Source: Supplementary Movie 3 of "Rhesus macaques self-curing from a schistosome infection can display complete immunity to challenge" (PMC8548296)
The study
The authors infect macaques with S. mansoni, infect them again at week 42, and follow parasite burden, blood markers and antibodies. They also add plasma taken at different times to schistosomula (young larval worms) in culture, and test viability, motility, chromatin marks and gene expression.

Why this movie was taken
It is the control for two companion movies of larvae cultured with macaque plasma. Cercariae (the infective stage) were mechanically transformed, their bodies separated and kept 72 h in supplemented M169 medium at 37 °C, then cultured a further 48 h; the controls in this assay were in medium only, without plasma. Single field, many larvae, Olympus CKX41 inverted microscope; the images appear to be transmitted light. No stain or fluorescent marker is mentioned for the motility recordings, so the pink background reports nothing specific. The printed scale bar reads 200 pixel; its physical size, the frame interval and the recording length are not given.

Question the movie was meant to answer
What do the larvae look like after this time in culture without plasma, and how much, if at all, do they move or change shape?

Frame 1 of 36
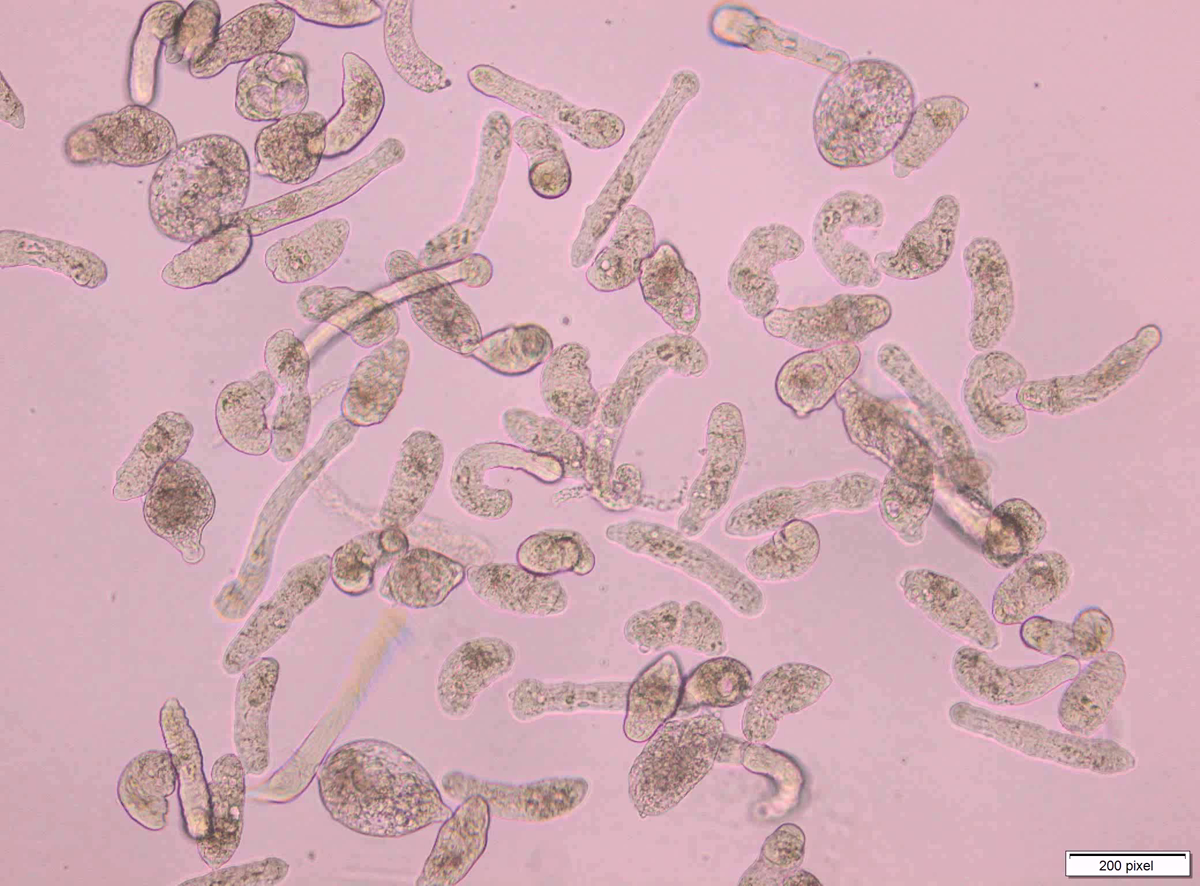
These are *Schistosoma mansoni* schistosomula, the young larvae that in a host migrate from the skin through the blood vessels toward the lungs. Each is a tail-less body covered by a syncytial tegument, its living exchange surface with the host, over circular and longitudinal muscle. From other work, circular muscle squeezes the soft, nearly constant-volume body long and thin, longitudinal muscle shortens it, and one-sided contraction bends it; suckers help it grip as it crawls. The companion movies test whether macaque plasma disturbs this neuromuscular activity and larval condition. This culture, about five days after transformation, shows the baseline without plasma.

Most larvae look intact, with smooth, continuous outlines and granular, translucent interiors. They range from slender rods, some with a knob-like end, to short ovals and tightly bent C shapes, as expected if unsynchronised individuals were caught at different phases of extension, shortening and bending. Ring-like structures in several bodies are probably suckers, though a curled body seen end-on could look similar. A few are swollen, rounded and coarsely granular or vacuolated, perhaps failing to regulate volume or dying, though a strongly contracted larva also rounds up. One frame establishes variety of posture, not movement; following individuals must show which larvae are active.

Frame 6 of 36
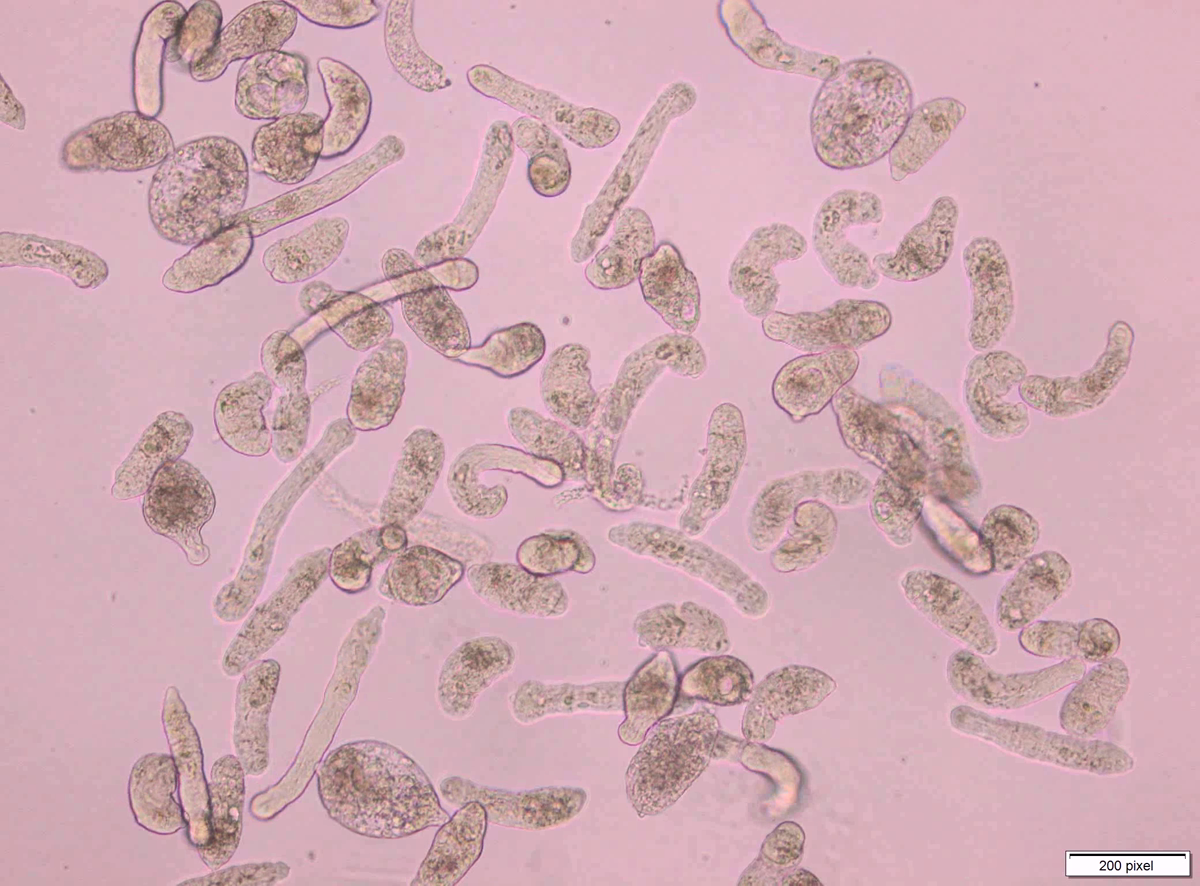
The larvae are alive and muscularly active without plasma, but they bend and change length largely in place rather than travelling. Neighbours act at different times while most bodies hold position, so drifting medium cannot explain the changes; each larva is probably driven by its own nerves and muscles. Beside the central-right cluster, a nearly straight larva arches over its curled neighbour, which also changes its curl, mostly in one step. Later, a slender larva in the cluster becomes broader and curved, consistent with longitudinal muscle shortening it, though it also leaves focus. Another larva hooks its free tip, suggesting one-sided contraction. At lower left, a long larva brings its raised end down into the focal plane, so some movement is vertical and easily missed.

The swollen, vacuolated bodies scarcely change shape, which fits poor condition better than a passing contraction, but this interval is too short to call them dead.

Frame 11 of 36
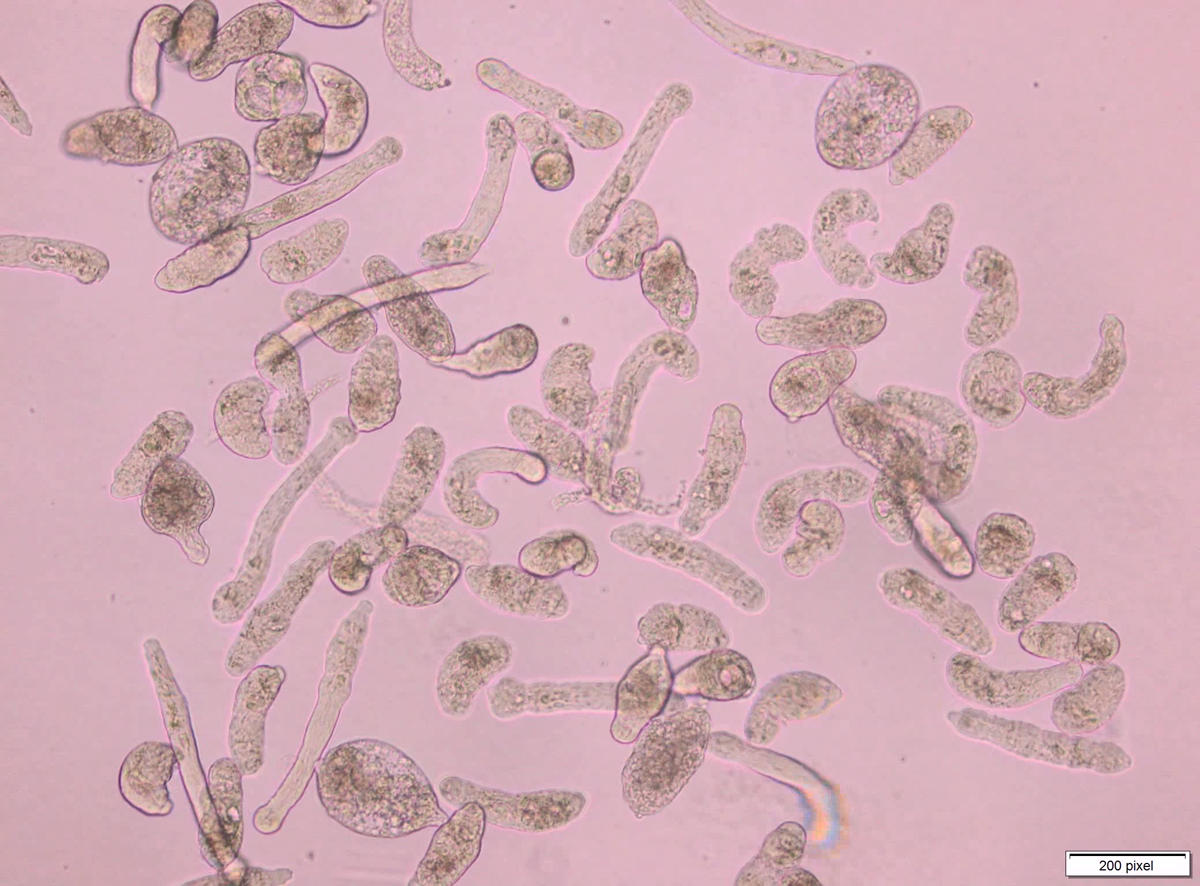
Several larvae are now in the extension phase, lengthening and thinning as expected when circular muscle squeezes a body of nearly constant volume. The clearest is the larva touching the large swollen body at upper right: it begins thick and knob-ended, then narrows and stretches beyond the field edge. The pointed larva at lower left also reaches much farther, although its tip leaves focus and returns, so some of the apparent gain may be tilt. Toward the upper left, the long larva lying across two shorter neighbours keeps a blunt, knobbed end for most of the interval, then draws it out into a taper, probably a probing movement. Near the bottom, a hooked larva reaches outward while its tip stays out of focus.

Others bend or shorten at the same time: on the right, a C-shaped larva closes into a compact oval while the straight one above it kinks. That oval shows that a rounded outline can be simple contraction. The large vacuolated bodies still keep their shape; the upper-right one shifts and turns slightly, perhaps nudged by its extending neighbour. Most larvae remain in place, so this is still posture change with little net crawling.

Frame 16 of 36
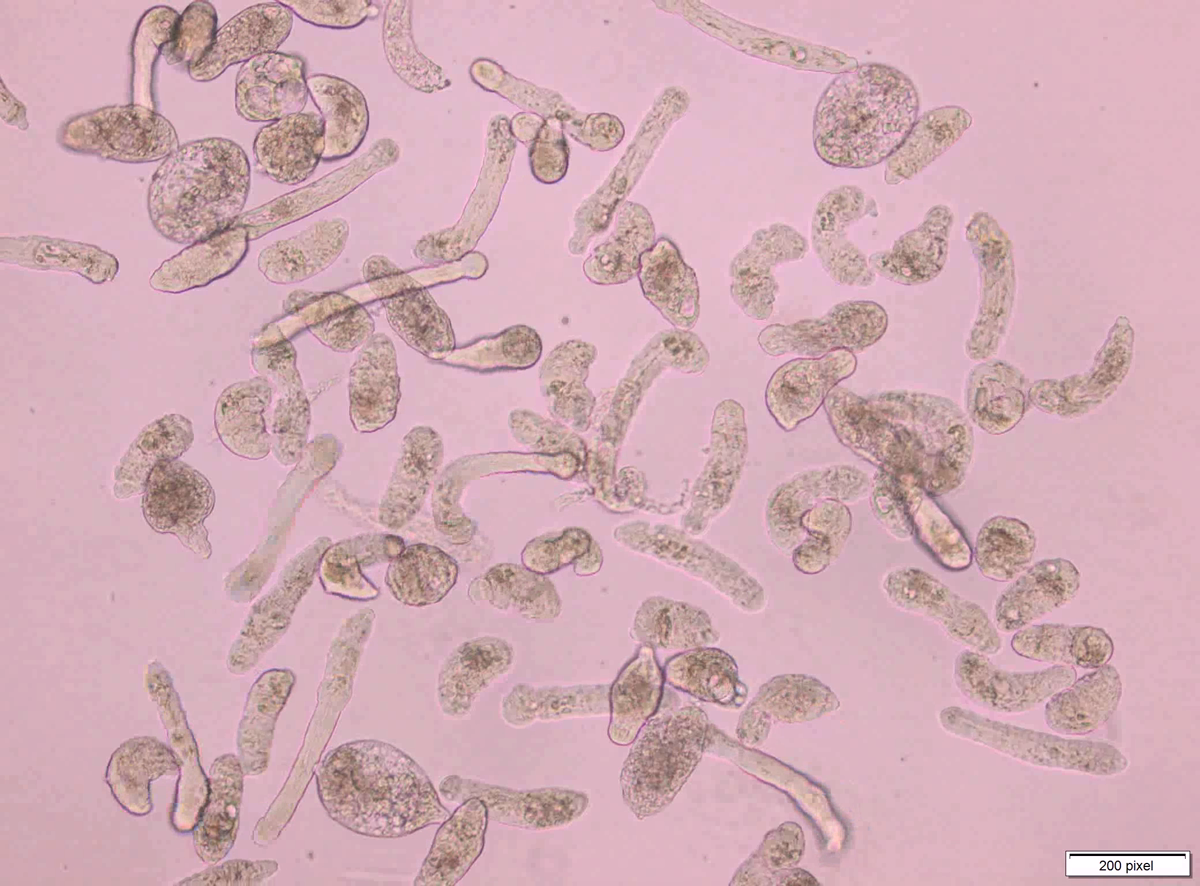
Individual larvae are now reversing posture, so their muscles relax and are re-engaged rather than being locked in spasm. The lower-left larva that had stretched out is shorter, with a broader, blunt lower end, mostly in one step midway through, as expected if longitudinal muscle takes over; part of it also changed focus, so tilt may exaggerate the change. On the right, the kinked larva straightens and lengthens again.

Left of the central cluster, a hooked larva pushes its tip into the cluster early and keeps it there, then opens its bend gradually. It may be probing or gripping, but attachment is not visible. The bottom larva first unhooks and reaches farther outward, then draws back a little as its raised tip comes closer to focus; the long larva left of centre partly leaves focus.

One larva in the lower-central cluster extends and turns from an end-on, ring-like view, and small clear beads stand out at its edge. A fainter bead was already visible there, so turning may simply expose blebs or vesicles that existed before. The large vacuolated bodies still hold their shape, and there is little net travel.

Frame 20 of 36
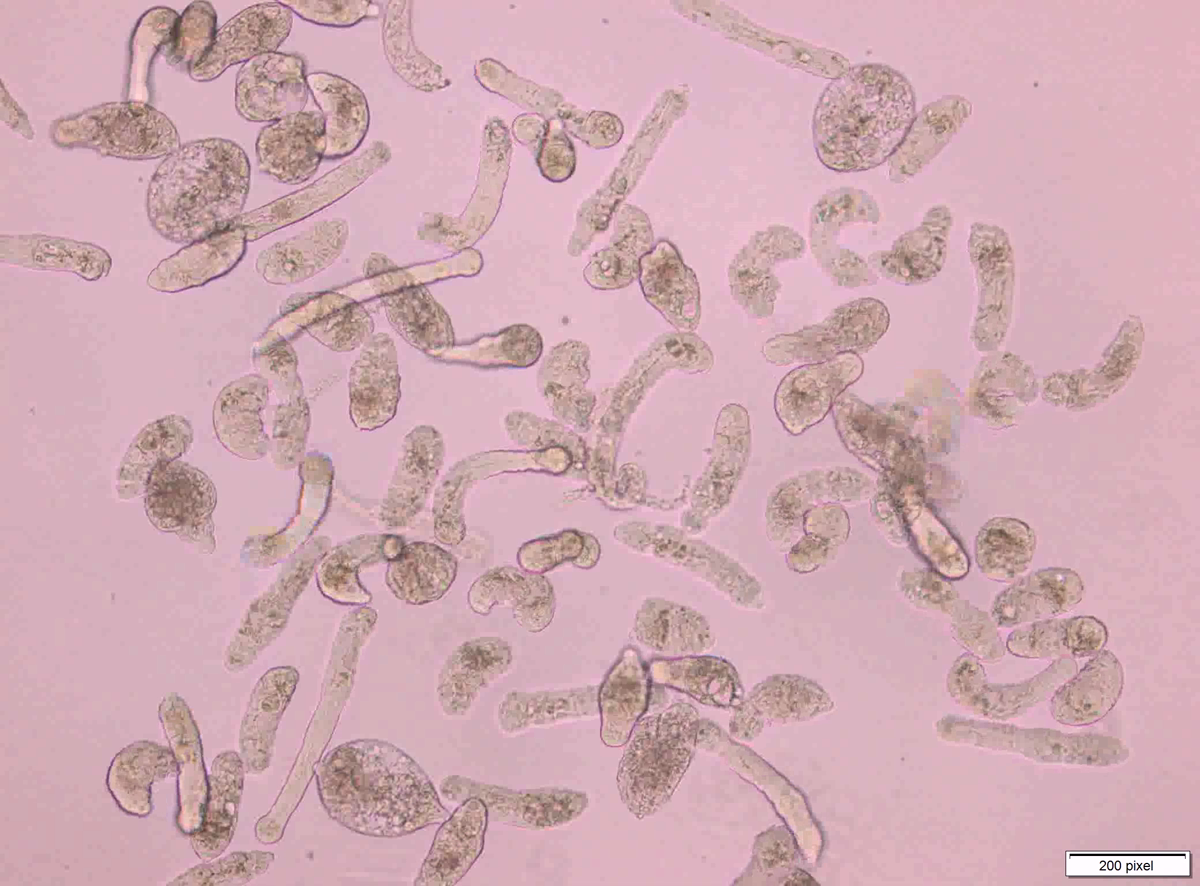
Contraction and bending now dominate in several larvae, while neighbours extend, so the population is still unsynchronised. The long larva left of centre holds its upper end nearly in place, draws in its lower end and becomes shorter, thicker and curved, probably through longitudinal muscle acting more strongly on one side. It also comes into focus, so some of the apparent shortening may be tilt. The slender larva at lower left likewise retracts its tapered upper end into a blunt one.

At lower right, a gently curved larva folds into a J and then holds it, and an oval larva near the centre bends into a C. Most of these changes appear in the same single step, so the recording rather than muscle may set their apparent speed. By contrast, the larva with edge beads draws its opposite end into a taper toward its neighbour. The clear beads persist without obvious spread, so whatever they are, this larva stays active.

In the central-right cluster, the arched larva fades, probably as it moves or leaves focus; compression hides its final posture. The large vacuolated bodies remain unchanged.

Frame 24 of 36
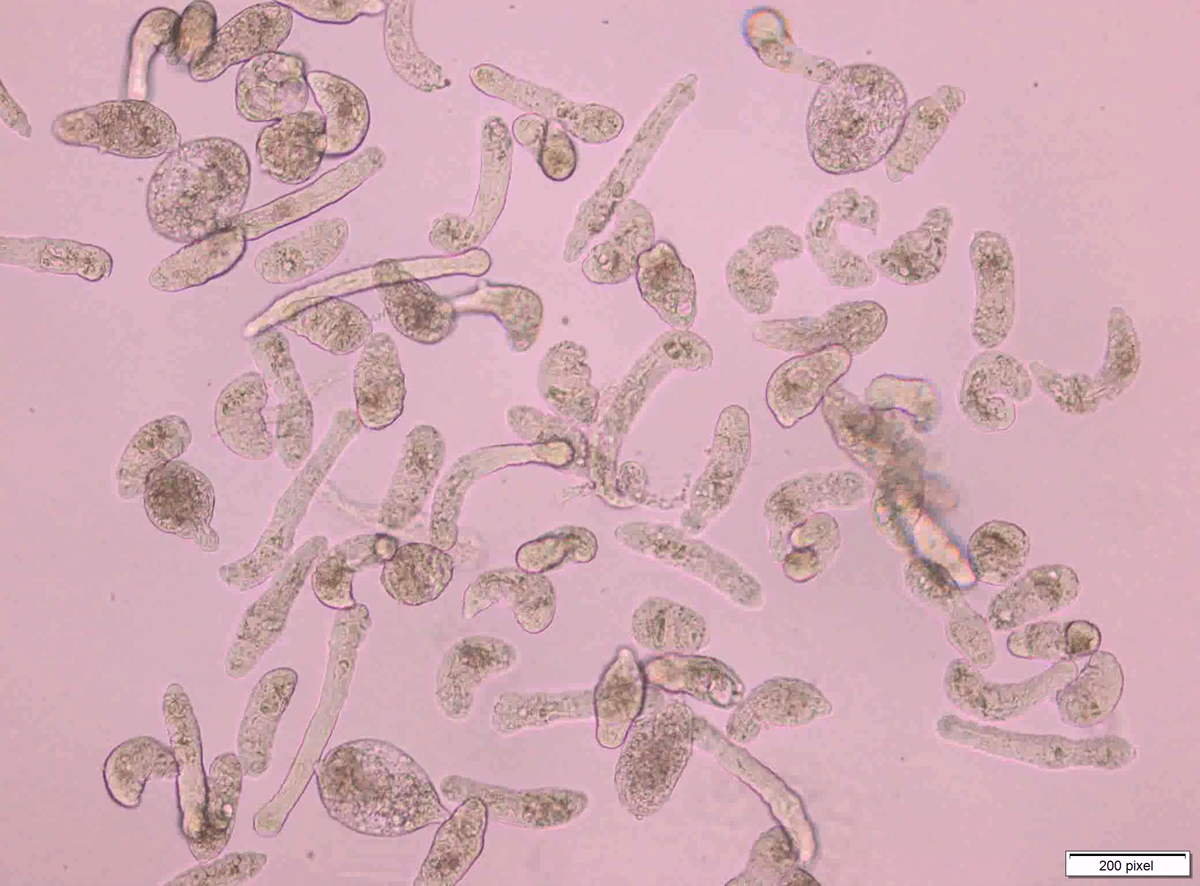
The same larva can pass from contraction back to extension, so its muscles still alternate. The long one left of centre, last seen short and curved, straightens into a thin rod, consistent with longitudinal muscle relaxing while circular muscle squeezes the body; it also settles into a flatter, more even focus, so lost tilt probably adds to the gain. The larva touching the upper-right swollen body does the reverse, drawing its far end back into view as a raised knob that continues to retract. Near the upper-left long larva, another swings its broad end into a hook beyond a narrow neck, probably by one-sided contraction.

In the central-right cluster, a curved body reappears in focus, possibly the arched larva that had faded.

Several unconnected larvae change in one step that is followed by a repeated image, so a recording jump or compression refresh probably creates that synchrony, and the step does not show true muscle speed. The swollen bodies show no clear contraction, and net travel remains small.

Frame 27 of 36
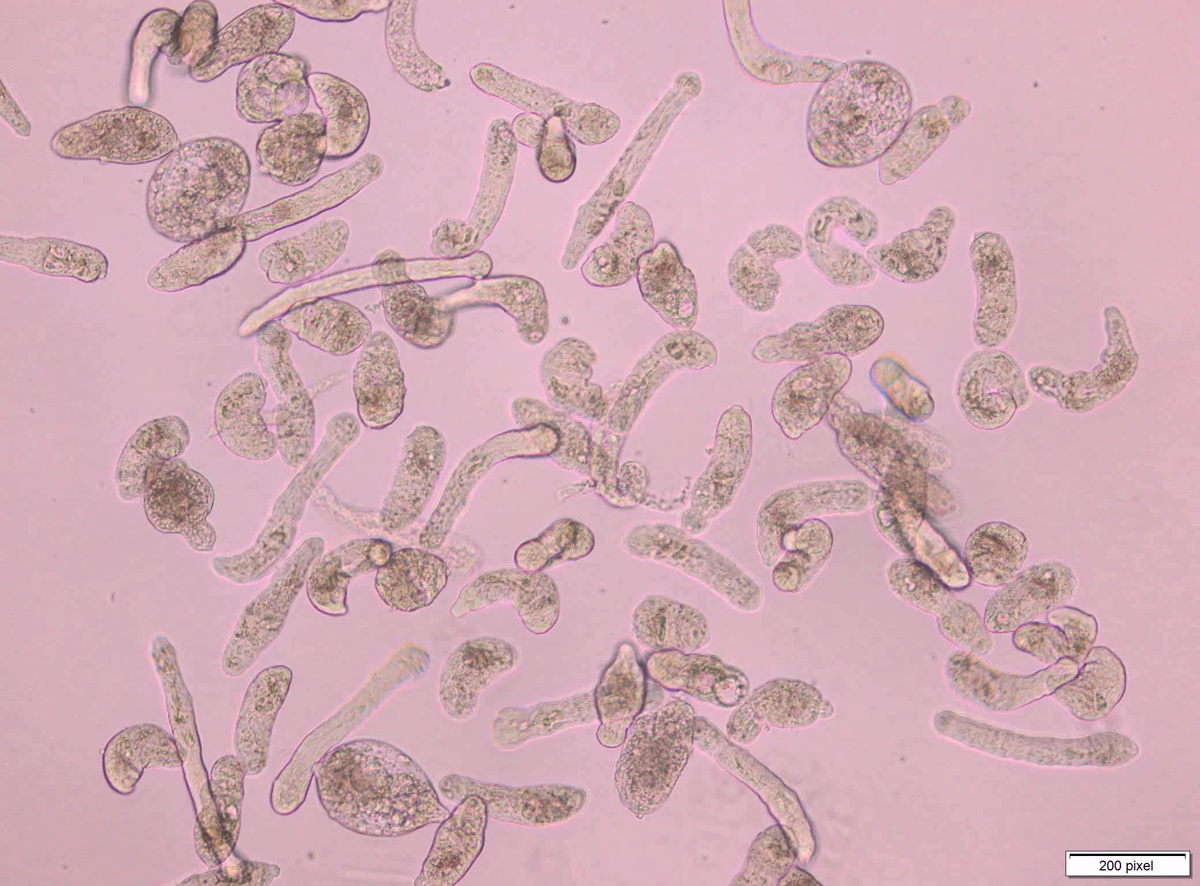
The larvae are repeating their cycles of extension, so this motor activity continues without plasma. The larva touching the upper-right swollen body first advances its raised knob slightly, then stretches past the field edge again, reversing its last retraction. At lower left, the larva that had shortened to a blunt end lifts its tip, then lengthens into a slender, focused process, probably as circular muscle squeezes it again. Because that tip has returned to focus, some of its apparent gain may be lost tilt.

The long larva beside the lower-left swollen body keeps its lower end nearly anchored while its free end swings sideways and rises out of focus. This looks like probing by one-sided contraction; its shorter outline probably reflects tilt. On the right, a C-shaped larva curls almost into a ring, while the small curved body beside the cluster straightens and turns.

The swollen bodies still show no clear contraction, and there is little net travel.

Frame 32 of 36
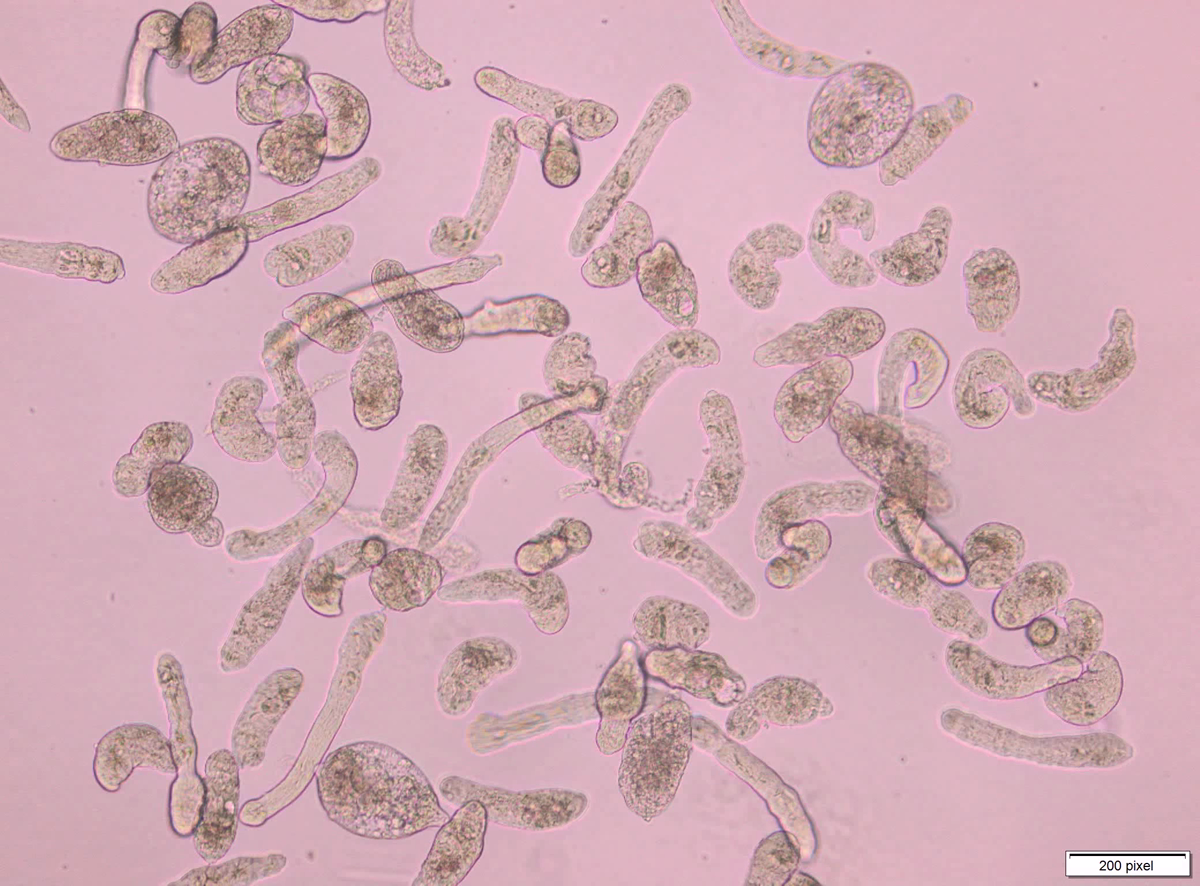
The larvae still switch between contraction and extension, each on its own timing, so the motor activity seen without plasma shows no obvious decline. Right of the main cluster, a rod-shaped larva shortens and broadens into an oval partway through, consistent with longitudinal muscle contraction. The slender lower-left larva draws its lower end up into a bulb, while its upper tip retracts less. In contrast, the knob-ended larva left of the central cluster holds its rear end and later stretches its front into the cluster, thinning as circular muscle probably squeezes it.

The long larva left of centre lifts its upper end out of focus, then brings it back as a hook, so bending and tilt are combined. Beside the lower-left swollen body, the swinging larva's raised tip returns to focus and its lower end now shifts outward, so its earlier hold was temporary. The near-ring larva uncurls at one end.

The swollen bodies again show no clear contraction, and most larvae stay near their starting places.

